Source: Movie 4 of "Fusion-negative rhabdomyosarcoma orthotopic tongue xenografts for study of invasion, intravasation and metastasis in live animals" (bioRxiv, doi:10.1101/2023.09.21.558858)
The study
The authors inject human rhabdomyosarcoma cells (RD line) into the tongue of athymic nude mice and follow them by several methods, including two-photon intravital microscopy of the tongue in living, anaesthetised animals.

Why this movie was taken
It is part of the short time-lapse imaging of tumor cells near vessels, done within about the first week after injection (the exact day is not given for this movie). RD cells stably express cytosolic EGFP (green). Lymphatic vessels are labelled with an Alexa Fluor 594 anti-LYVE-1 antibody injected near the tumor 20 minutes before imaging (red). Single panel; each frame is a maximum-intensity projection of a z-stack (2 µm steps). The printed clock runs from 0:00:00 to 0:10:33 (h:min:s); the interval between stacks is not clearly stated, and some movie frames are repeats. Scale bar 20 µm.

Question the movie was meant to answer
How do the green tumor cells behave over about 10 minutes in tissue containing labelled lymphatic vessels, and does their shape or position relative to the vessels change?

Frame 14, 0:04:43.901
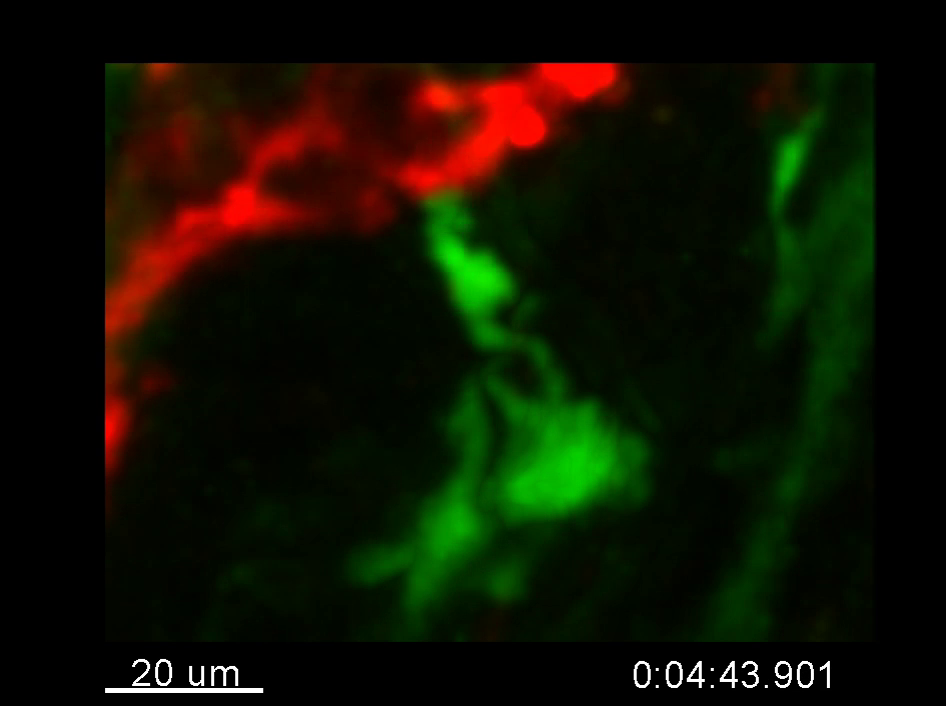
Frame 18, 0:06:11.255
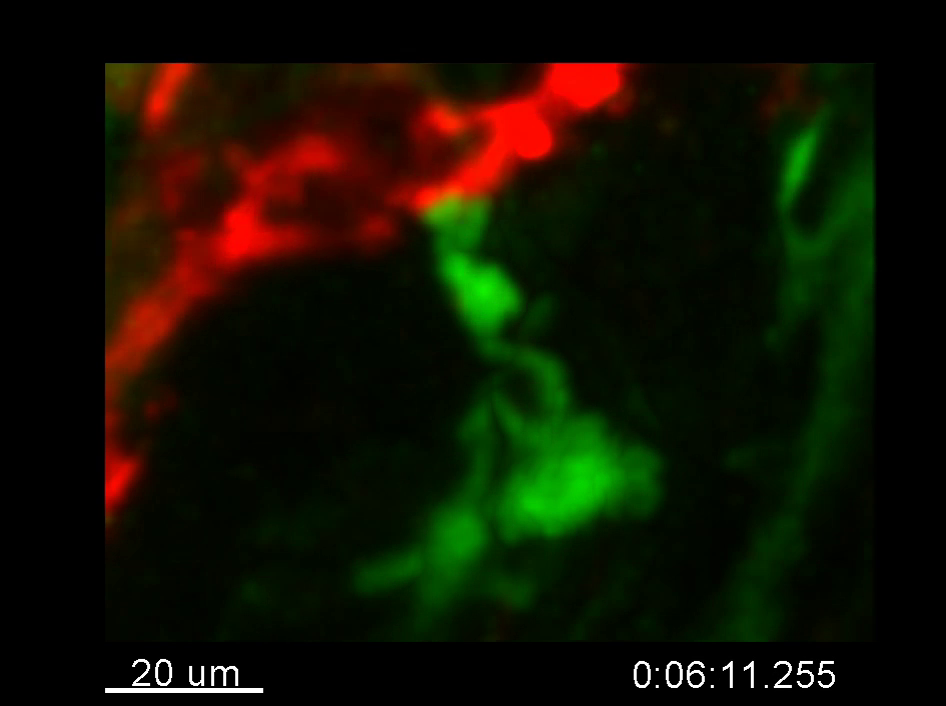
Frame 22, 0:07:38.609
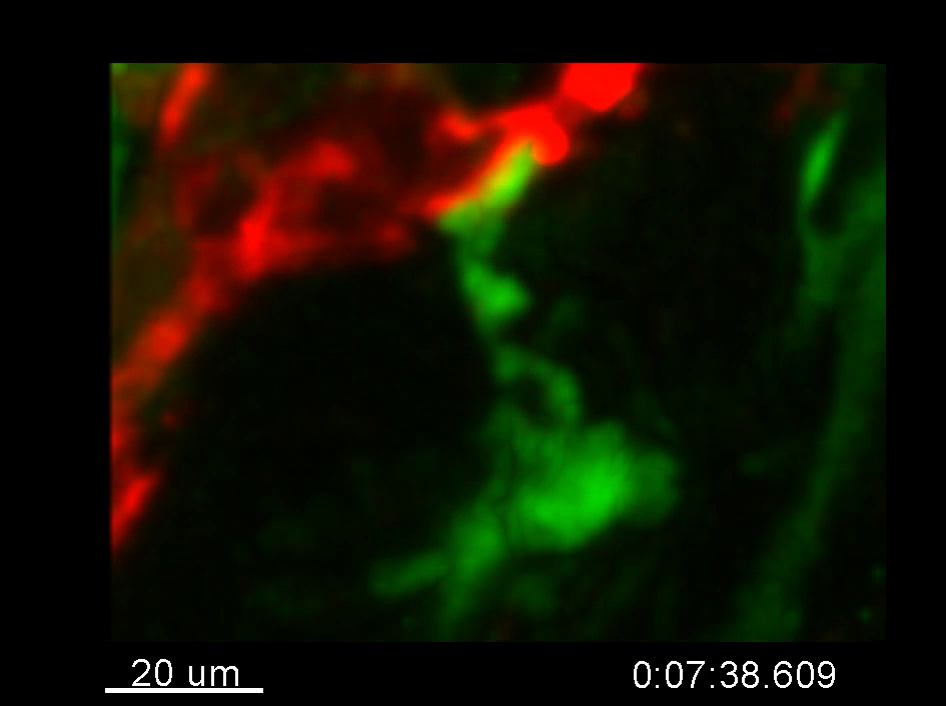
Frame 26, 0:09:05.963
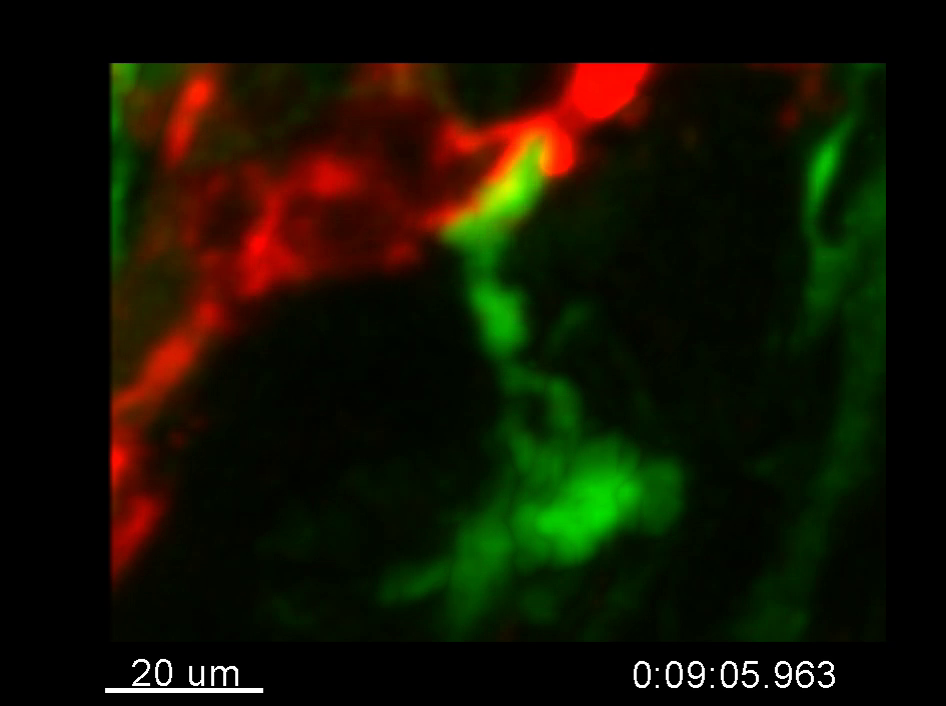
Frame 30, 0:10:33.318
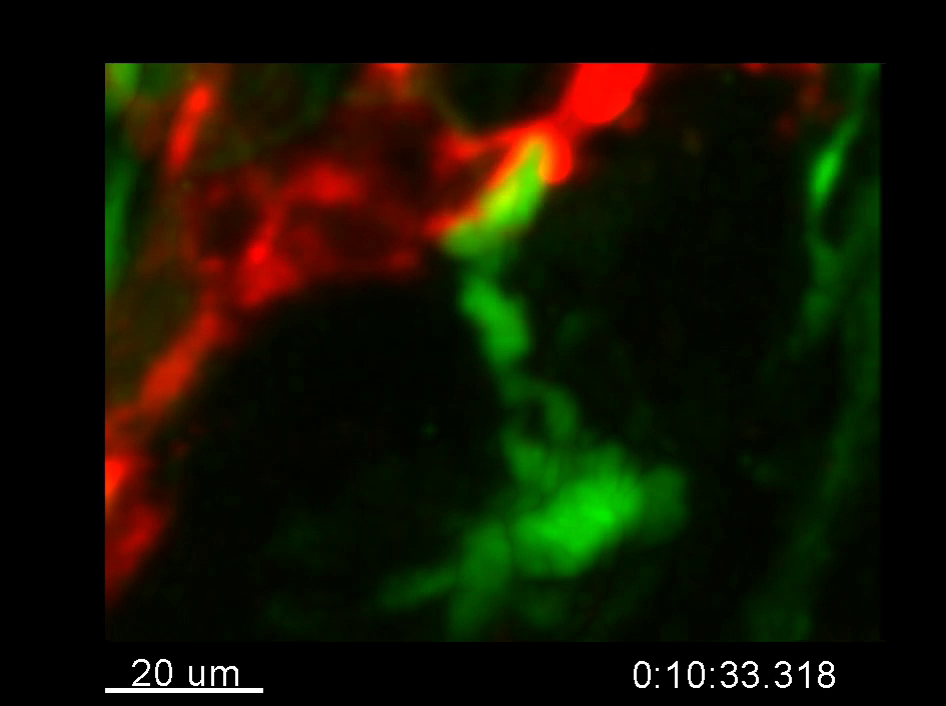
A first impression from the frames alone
The tumor front turns about a right angle at the wall, runs along the endothelium in a burst, then stalls. Seen: the process nears the wall at roughly 1.5-2 µm/min. Between frames 18 and 22 a lobe about 8 µm longer lies along the endothelium. It then gains 2-3 µm more and stops beside the round LYVE-1 body. The fastest apparent change comes after projected contact, not before. Established: cells can change speed and direction when they reach a new adhesive or stiff surface. Inference: the abluminal wall may act as a track and the round body as an obstacle or partner. A depth shift in the same interval could also have exposed an existing lobe, and one event cannot show attraction.

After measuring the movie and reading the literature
Tumor cell surges along vessel after touching it
In living mouse tongue, one muscle-tumor cell process creeps to a lymphatic vessel, bends to follow its wall, surges along it and then slows; one other process does much the same at a blood vessel, but two chosen examples cannot show that touching the wall caused it.

Two limits come first. The original z-slices are unavailable, so a lobe already present at another depth cannot be finally excluded. And the behavior is counted in only two chosen processes, one per movie, so the cause is untested.

A tumor cell process in mouse tongue nears a lymphatic vessel. The movie holds eight distinct images; frames 19-21 repeat frame 18, and Figure 7H's stamps imply about 90 seconds between stacks. Measured against landmarks on the vessel, the process closes on the wall at 1.2-1.9 um/min. Its tip then advances along the wall by 3.6, 8.1, 2.0 and 0 um per interval, peaking at 5.4 um/min. The lobe lies within 1-6 degrees of the LYVE-1 strand, and the bend is 53-70 degrees, not a right angle. The surge follows first projected contact by one interval.

The lobe's footprint is dark until frame 18 and then about eightfold brighter, without an abrupt change in surrounding tissue. In that interval the lobe gains 28 units of green and the blob behind loses 20, which suggests movement of cell content. Against a closed transfer, total green rises throughout, and the next gain of 20 is matched by a loss of only 4.

One of five other movies opened repeats the sequence clearly. In Movie 5 a process touches a blood vessel, continues at 2-4 um/min, then one to two stacks later runs along it at about 16 and 9 um/min before slowing. The field edge confounds its final stop. There the lobe's gain is not matched by its visible tail, 39 against 3 units, so material came from outside the stack or measured area; the flow account is shown in one of two. Movie 6 is too faint to count. In Movie 7, without labelled vessels, one protrusion never exceeded 1.8 um/min over six steps, and Movie 2 shows no comparable surge by eye.

The best reading is real advance guided by the wall, about 65% likely. That contact triggers it, that the round LYVE-1 body stops it, and whether the cell is outside or inside the vessel are not shown. Red falls under the lobe but elsewhere too.

The paper pictures both sequences and says cells travel along vessels; I found no speeds, delay or surge in the passages read. Cultured breast cancer cells already move about twice as fast along endothelial networks as toward them. What is left as new is two live, minute-scale examples in this tumor: worth measuring over many contacts, modest as a finding.

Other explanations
(1) Depth shift exposing an existing lobe (about 20%, raised because of the unmatched green gain in Movie 5). For: drift, rising total green, projections. Against: Movie 4 footprint at background through frame 18, loss behind it in the same interval, ordinary tissue similarity, stepwise tip advance in Movie 5. A tilt is not excluded.
(2) Entry into the lymphatic wall or lumen (about 10%). For: red in the lobe footprint falls 211->154->128->123. Against: red on the left wall also falls 68->53.
(3) Tissue motion or a second cell at the wall (about 5%). Against: stable landmark spacing and dark footprint beforehand.
(4) Ordinary irregular protrusion growth that merely coincided with contact. This competes with cause, not with motion. Two events against one vessel-free protrusion that never exceeded 1.8 um/min are too few to reject it.

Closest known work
Nearest: PMC8331046 (passages opened). Breast cancer cells in 3D culture move to endothelial networks at 0.40 um/min and along them at 0.73 um/min, called twice the speed. Same: approach, contact, faster movement along the vascular surface. Differs: culture, averaged cell-body tracks, slower, sustained crawling. Left as new: minute-scale speeds of two rhabdomyosarcoma processes in living tongue, with a short surge then slowing.
PMC4822155 (passages opened): melanoma along outer vessel walls in mouse brain, about 21 um/day; no contact kinetics.
PMC4924994 (passages opened): live vessel-guided glioblastoma migration controlled by ephrin-B2; hours scale, blood vessels.
PMC9672103 (search abstract only): neutrophils move outside endothelium along pericytes.
PMC5347029 (search abstract only): neutrophils enter and crawl within lymphatics.
Tumor-cell surge kinetics at a lymphatic did not appear in the searches, which cover only part of the literature.

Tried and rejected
Frames 19-21 as intermediate steps: copies. First green-mass split misplaced the neck in frames 26 and 30; redone. Topmost-pixel tip failed at frame 22, threshold 100; replaced by a wall-frame coordinate. Right angle: rejected. Round body as obstacle: not supported. Burst starting at the moment of contact: rejected, it lags in both movies. Green transfer as the general mechanism: fails in Movie 5. Wall opening from the red loss: not specific. Movie 5's final stop as a stall: field edge. Movie 5 axis before frame 35 (180, 177, 66 deg) describes a small blob and is not used. Movie 7's last tip: tracking failure, dropped. Movie 6 speed: too faint and broken up.

